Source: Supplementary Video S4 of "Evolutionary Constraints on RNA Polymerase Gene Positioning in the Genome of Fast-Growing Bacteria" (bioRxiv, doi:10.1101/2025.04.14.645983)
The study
The authors move the rplKAJL-rpoBC locus, which encodes the RNA polymerase β and β' subunits and several translation-related proteins, to different places in the two-chromosome genome of Vibrio cholerae, and test what this does to the cells. The locus normally lies near the replication origin of chromosome 1.

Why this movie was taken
It is one of four time-lapses (parental strain, Tnp+35, Tnp+1120, Tnp+479II) made to look at cells directly, because optical-density growth curves cannot separate growth rate from viability or cell shape. Here the strain is Tnp+479II, with the locus moved to the terminus of chromosome 2. Live cells on an LB-agar layer at 37°C, 60X objective; single greyscale transmitted-light view, no fluorescent marker (the exact contrast method is not stated). One frame every 2 min, printed clock 0 to 96 min (Methods mention 3 h of imaging). Scale bar 5 µm.

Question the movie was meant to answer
How do cells of this strain grow and divide over time, and do any show unusual shape, division or death?

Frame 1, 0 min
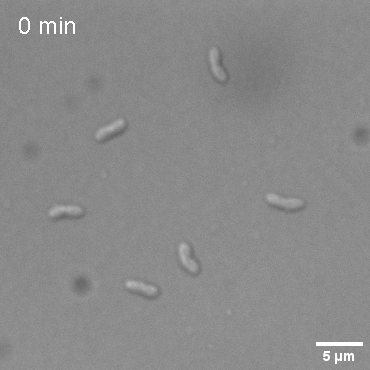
Each Vibrio cholerae cell is a curved rod that grows by inserting new peptidoglycan into its side wall, then divides when an FtsZ ring directs septum building at midcell. In other work, its curvature depends on the periplasmic filament CrvA. Growth speed rests on transcription and translation: RNA polymerase makes the rRNA and mRNA needed for new ribosomes. Near the origin of chromosome 1, rpoBC and its ribosomal-protein neighbours are copied early, and in fast growth overlapping replication rounds raise their dosage. At the terminus of chromosome 2 they are copied late, so this strain should have fewer copies per cell, though autoregulation of the operon could compensate. The movie asks whether that relocation slows elongation, delays division, distorts shape or kills cells.

At the start, six well-separated cells lie on nutrient agar, each able to found a traceable microcolony. They are roughly 3.5 to 4 µm long and mostly gently curved, with smooth outlines and no filaments, swelling or lysed ghosts, so relocation has not grossly disrupted their shape. A slight waist in the leftmost cell may be early constriction or simply its bend; no cell shows a clear septum. One frame cannot establish growth or viability, so renewed elongation will be the first test.

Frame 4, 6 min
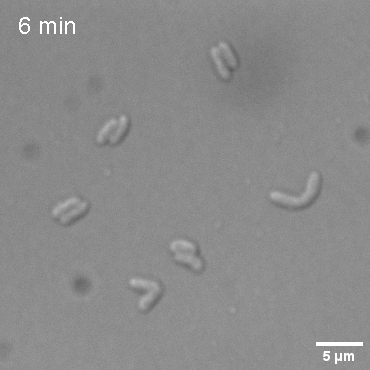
All six cells have grown through roughly one generation, so every founder is viable and has restarted biosynthesis. Five are now daughter pairs, each daughter about 3 to 3.5 µm long, and the total length per founder has risen nearly twofold. Almost all of this appears between clock 0 and 2 min, far too fast for cell-wall synthesis when V. cholerae's fastest doubling takes around 16 to 20 min. The recording therefore probably skips time there, and the jump cannot give a growth rate. From 2 to 6 min the cells lengthen only slightly, as expected of real growth.

Four sister pairs lie alongside each other, and one forms a V joined at the tip. Probably the daughters pivoted at their new poles as elongation pushed them against the agar. The remaining founder is about 7 µm long and sharply bent, without a clear septum: it is either dividing later than its neighbours or hiding a septum at the bend. No cell lyses or swells.

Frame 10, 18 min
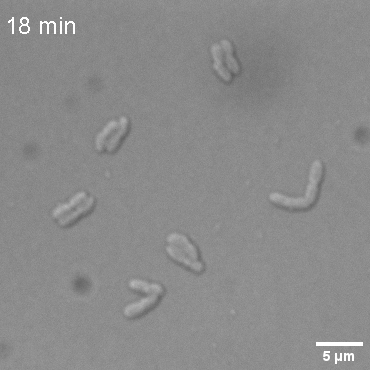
All six lineages are now in steady elongation and their next division round is starting. Colony area rises by about 17% from 6 to 18 min, gradually and without jumps, implying a doubling time near 50 min, well above the roughly 16 to 20 min known for fast-growing V. cholerae. That fits reduced biosynthetic capacity, but recovery from mounting could also slow them, and only the parental movie can separate the two.

From about 14 min, waists appear in some cells, clearest in one sister of the leftmost pair, then in the upper arm of the V and one sister of the topmost pair. These are probably sites where FtsZ-guided septal synthesis is pulling the envelope inward, though no new daughter has separated. The bent founder lengthens from about 7 to about 8 µm and gains a waist partway along one arm, favouring two daughters still joined at the bend over one undivided cell. The central sisters slide into tighter side-by-side contact as they elongate. No cell lyses.

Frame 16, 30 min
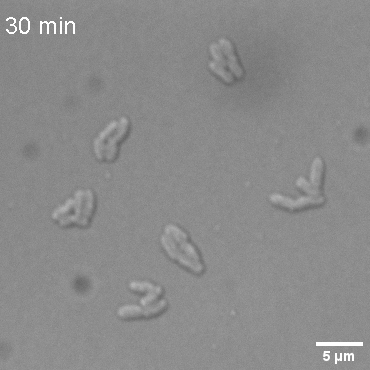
The second visible division round is now splitting cells, so this strain completes septation despite the late-replicating rpoBC. The leftmost pair hinges at its waists at 20 to 22 min and becomes four cells around an open gap. Between 22 and 24 min the upper arm of the V folds sharply and its lower arm shows a waist, while in the bent lineage a short daughter swings out beside its sister. That confirms the bend joined two cells, and one arm has now divided ahead of the other.

Constriction is gradual but the folding abrupt: probably elongation loads the cells against the agar until the thinning septum gives way as a hinge. In the topmost pair one sister has split. The upper-left pair bows at midlength, and the central pair lengthens with less certain septa. Colony area rises by about 30% in 12 min, a doubling time near 30 to 34 min. Growth is therefore faster than before 18 min, as expected if the cells were still recovering from mounting, though opening gaps between folded daughters inflate the area slightly. No cell filaments or lyses.

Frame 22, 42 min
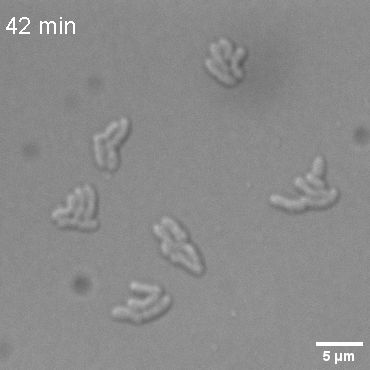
Every lineage has now taken the second division round far enough to fold or split, so late-replicating rpoBC has not blocked septation in any founder's progeny. The topmost pair's undivided sister breaks between 34 and 36 min, its lower daughter swinging outward. The upper-left pair, which had been bowing together, sharpens to a corner at 38 to 40 min, and the right-hand lineage's upright arm folds at about 40 min. The central pair gains clefts and offset ends from 36 min and now looks like four cells, so its septa probably formed before they were visible.

These separations span about 20 to 40 min, more than half of a generation at the present growth rate, as expected when each cell times its own division. Elongation continues meanwhile: in the lower colony, folded daughters lengthen into nearly parallel arms, and in the leftmost, growing cells close the central gap. Sliding alongside sisters probably gives them the easiest room to extend. New kinks there may foreshadow a third round. No cell filaments, swells or lyses.

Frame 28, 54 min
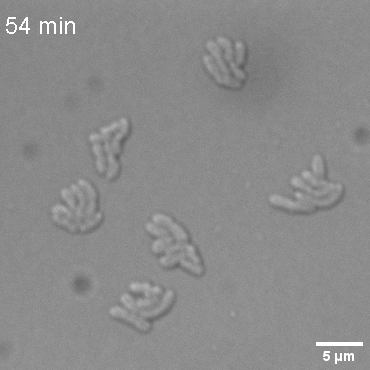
The strain is moving into its third visible division round, so cells carrying the late-replicating rpoBC can grow and divide repeatedly. The lower colony leads: the inner cell produced by the earlier fold bends at midlength by 46 min and separates into two by about 50 to 52 min. The upper cell from the same fold kinks abruptly between 50 and 52 min, again suggesting that a thinning septum gives way as a hinge. Sister cells thus divide within a few minutes of each other. Below them, the two cells still joined at a waist from the previous round separate slowly: from about 44 min the joint sharpens, then the left daughter's new pole pushes past its sister.

The same slip-and-fold growth turns chains into compact fans. In the central colony, short cells swing outward from about 46 min; in the leftmost, the basal cells bow and split into two arms. In the right-hand colony a new pole slides out at the basal chain's waist by 54 min. The bent right-flank cell of the topmost colony now resolves as two. Side contact probably guides this packing, while hidden septa make exact counts unreliable. The longest traceable cells, about 5 µm, are plausibly predivisional rather than filamentous, and none swells or lyses.

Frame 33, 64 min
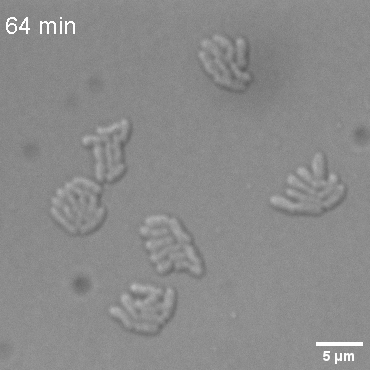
The third division round is now spreading through most colonies, so cells with late-replicating rpoBC keep pairing elongation with septation. In the lower colony, the outer-left rod bends gradually from about 58 min and by 64 min looks like two cells meeting at an angle, while the long curved arm beside it straightens and gains indentations. In the central colony, the long upper rod breaks into two angled segments between about 58 and 62 min. These divisions support reading the earlier 5 µm cells as predivisional, not filamentous.

Daughters slide alongside one another until the central cells form a comb and the right-hand ones a fan. In the upper-left colony, a short end cell swings outward. The leftmost colony fills its gaps, rounds up and touches that neighbour by 64 min, so contact between lineages may soon begin to steer growth. The topmost colony changes least, though hidden septa could mask divisions. No cell lyses or swells.

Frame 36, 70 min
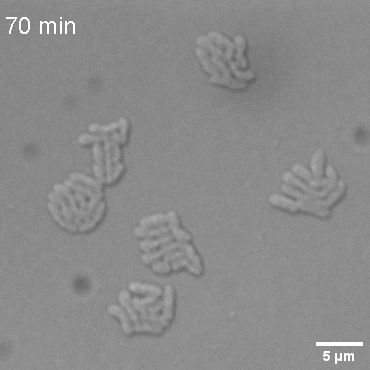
The third division round continues in cells that earlier looked undivided, so septation is still keeping up with growth. In the right-hand colony, the long basal rod stays smooth until 66 min, then steps apart by 68 min as a new pole slides outward past its neighbour. Its septum had therefore probably formed before separation became visible. In the topmost colony, the upright flank cell gains a waist and kinks into two segments by 70 min, supporting the suspicion that this lineage was dividing without obvious outward change.

Elsewhere, cells mainly lengthen and slide. The central comb's cells extend outward while the upper flank cell slips past its neighbours, and the bend in the lower colony's outer-left pair sharpens to nearly a right angle, as at a hinge between daughters. Rods at the free end of the upper-left colony extend outward, while its opposite end stays against the leftmost colony; contact has not visibly stopped either lineage. No cell filaments, swells or lyses.

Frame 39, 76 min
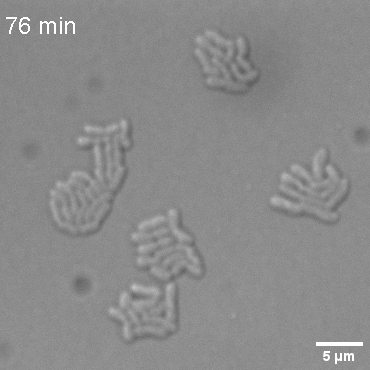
Growing lineages now press on one another, and elongation continues through the contact. The upper-left colony's parallel rods lengthen toward the leftmost colony, and by 74 to 76 min their poles wedge into its flank. There the neighbouring cells realign and the rounded outline opens, so the two clones form one packed group. The lower colony's upright rod and the central colony's basal cells close their gap, and by 76 min they are touching or nearly so.

Inside the central colony, the lower cells bow into nested arcs between 72 and 76 min. Probably these rods buckle as they lengthen between neighbours, though natural Vibrio curvature may set the direction, so this bending need not be a shape defect of the strain.

Separation continues too: the upper-left colony's end cell slips so that its lower pole juts past its neighbours, and the right-hand colony's basal daughter slides further outward. No cell lyses, swells or clearly filaments.

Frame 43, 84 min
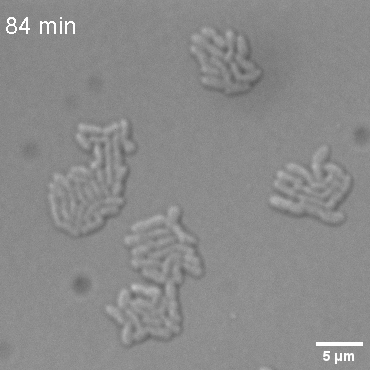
Compressed cells are now yielding at what are probably division sites, so septation continues inside the merged colonies and some cells may be entering a fourth round. Where the upper-left rods press into the leftmost colony, the neighbouring flank cells hold until 80 min, then swing outward together by 82 min. The rods also give way: one outer rod steps at its side by 82 min, and the opposite one kinks by 84 min. At that colony's free end, a short cell folds away from its neighbour between 78 and 80 min.

In the central colony, the nested arcs break by 82 to 84 min into angled segments, some now pointing into the lower colony, with which contact is clear. This favours loaded rods hinging at septa over a fixed shape defect, though natural curvature may still contribute. In the topmost colony, a pole pushes outward beside the upright flank cell. The right-hand colony's flank curls inward as its cells lengthen. No cell lyses or clearly filaments.

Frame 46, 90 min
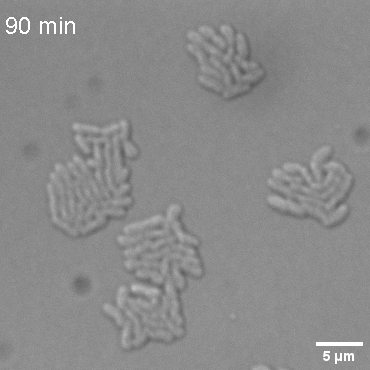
Septation keeps pace with growth, and a fourth round looks likelier as more cells give way at joints. The clearest event is in the right-hand colony: its basal cell pushes outward until 88 min, then by 90 min folds sharply upward into a V. As before, slow loading then sudden rotation suggests a nearly finished septum acting as a hinge. In the topmost colony, the curved cells at the lower right flank resolve progressively into short, angled segments, so that apparent bend was probably daughters meeting end to end.

In the merged group, the rod that kinked at 84 min turns its lower segment sideways by 86 to 88 min, adding another outward pole to the stacked flank. The leftmost clone's arched upper cells open into parallel poles that push into the gap beside the invading rods. The central comb lengthens toward that clone, narrowing the space between them. Crowding therefore redirects cells without visibly halting elongation. No cell lyses or clearly filaments.

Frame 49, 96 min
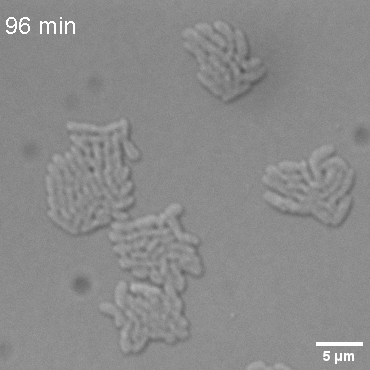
The four lineages on the left are now joining into one packed group, and their cells keep growing at its contacts. The central comb's upper rods extend toward the leftmost clone while the lowest cell of that clone's stacked flank pushes out to meet them, so their poles touch or nearly touch by 94 to 96 min. Inside the comb, short, angled segments stand out among the parallel rods by 94 min, probably because confined cells give way at septa. Some of these joints were already faintly visible at 90 min and the 92 min view is out of focus, so they need not all have formed just now; tilting or overlap could also contribute.

Elsewhere, the lower colony's outer-left cell kinks near its middle by 96 min, a likely division site. In the right-hand colony, the V formed at 90 min closes against the flank as its outer arm turns upright, and the upper protruding cell hooks over, without a clear septum.

Through the final frame, cells with the relocated locus grow and divide repeatedly without visible lysis or clear filamentation. Any cost is therefore more likely slower growth than death or gross shape failure, but that requires the parental movie.

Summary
Each *Vibrio cholerae* cell turns nutrients into ribosomes, proteins and envelope, elongates, then divides at a septum. Moving rpoBC to the late-replicating terminus of chromosome 2 should lower its dosage, but this movie does not measure copy number or expression.

Six single rods start the movie. An implausibly fast jump to daughter pairs or bent chains between 0 and 2 min suggests missing time. Steady elongation follows. Waists appear from about 14 min, and the second visible division round separates cells mainly between 20 and 40 min, with lineages out of step. A third round runs from about 45 to 70 min, and a fourth is probably under way after 80 min. Colony area grows slowly at first (doubling near 50 min before 18 min), then doubles about every 30 to 40 min. The average over the movie is about 33 to 35 min, though gaps between cells make this approximate.

Daughters slide alongside one another or fold at joints, probably thinning septa. Neighbouring clones meet from 64 min and four form one packed group by 94 to 96 min, still growing.

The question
The movie answers the question partly. All six founders grow and produce dividing progeny, shown by single cells at 0 min, small clusters at 30 min, and progressively larger colonies at 64, 76 and 96 min. I saw no lysis, swelling or clear filamentation. Bent cells often resolved into two, and others bowed under crowding, so bending alone is not evidence of a shape defect. Parental cells in the companion movie also bend and fold as they divide. Blocked division inside packed colonies at 96 min would be hard to detect.

Whether relocation slows growth stays open. Isolated parental colonies in the companion movie double in area in about 27 to 31 min if its frames are also 2 min apart, which hints at slower growth here. But that movie's clock is unreadable, the parental rate late in its movie overlaps the late rate here, and the apparent time gap removes the first generation. Six founders also cannot exclude rare death.

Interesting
Joined cells repeatedly load slowly, then fold within about 2 min (22 to 24, 50 to 52 and 88 to 90 min). Parental cells fold within one frame too, so this is not peculiar to the relocated strain. The last connection between daughters may fail mechanically, although in other Gram-negative bacteria separation is a gradual constriction (PMC4999543), and on agar *E. coli* daughters slide side by side depending on their interaction with the surface (PMC2818839). I am confident of the abruptness, less of the cause. Image FtsZ and membrane every few seconds, changing agar stiffness or septal hydrolases.

Growth seems little affected by clone contact: between 64 and 96 min, the isolated topmost colony grows about 1.8 to 1.9-fold in area and the merged left-hand pair about 1.8 to 2.0-fold. Nutrients and space may not yet be limiting. Confidence is moderate, because few colonies are compared. Segment many isolated and touching colonies and compare elongation rates.

Lineages from similar founders divide out of step by up to about 20 min and build different shapes: combs, fans and compact discs. Division timing and the angle of early folds may set later architecture. Confidence is high for the differences, low for the cause. Track lineages with a membrane dye and replication-origin markers, in parental and curvature-deficient (ΔcrvA) cells.

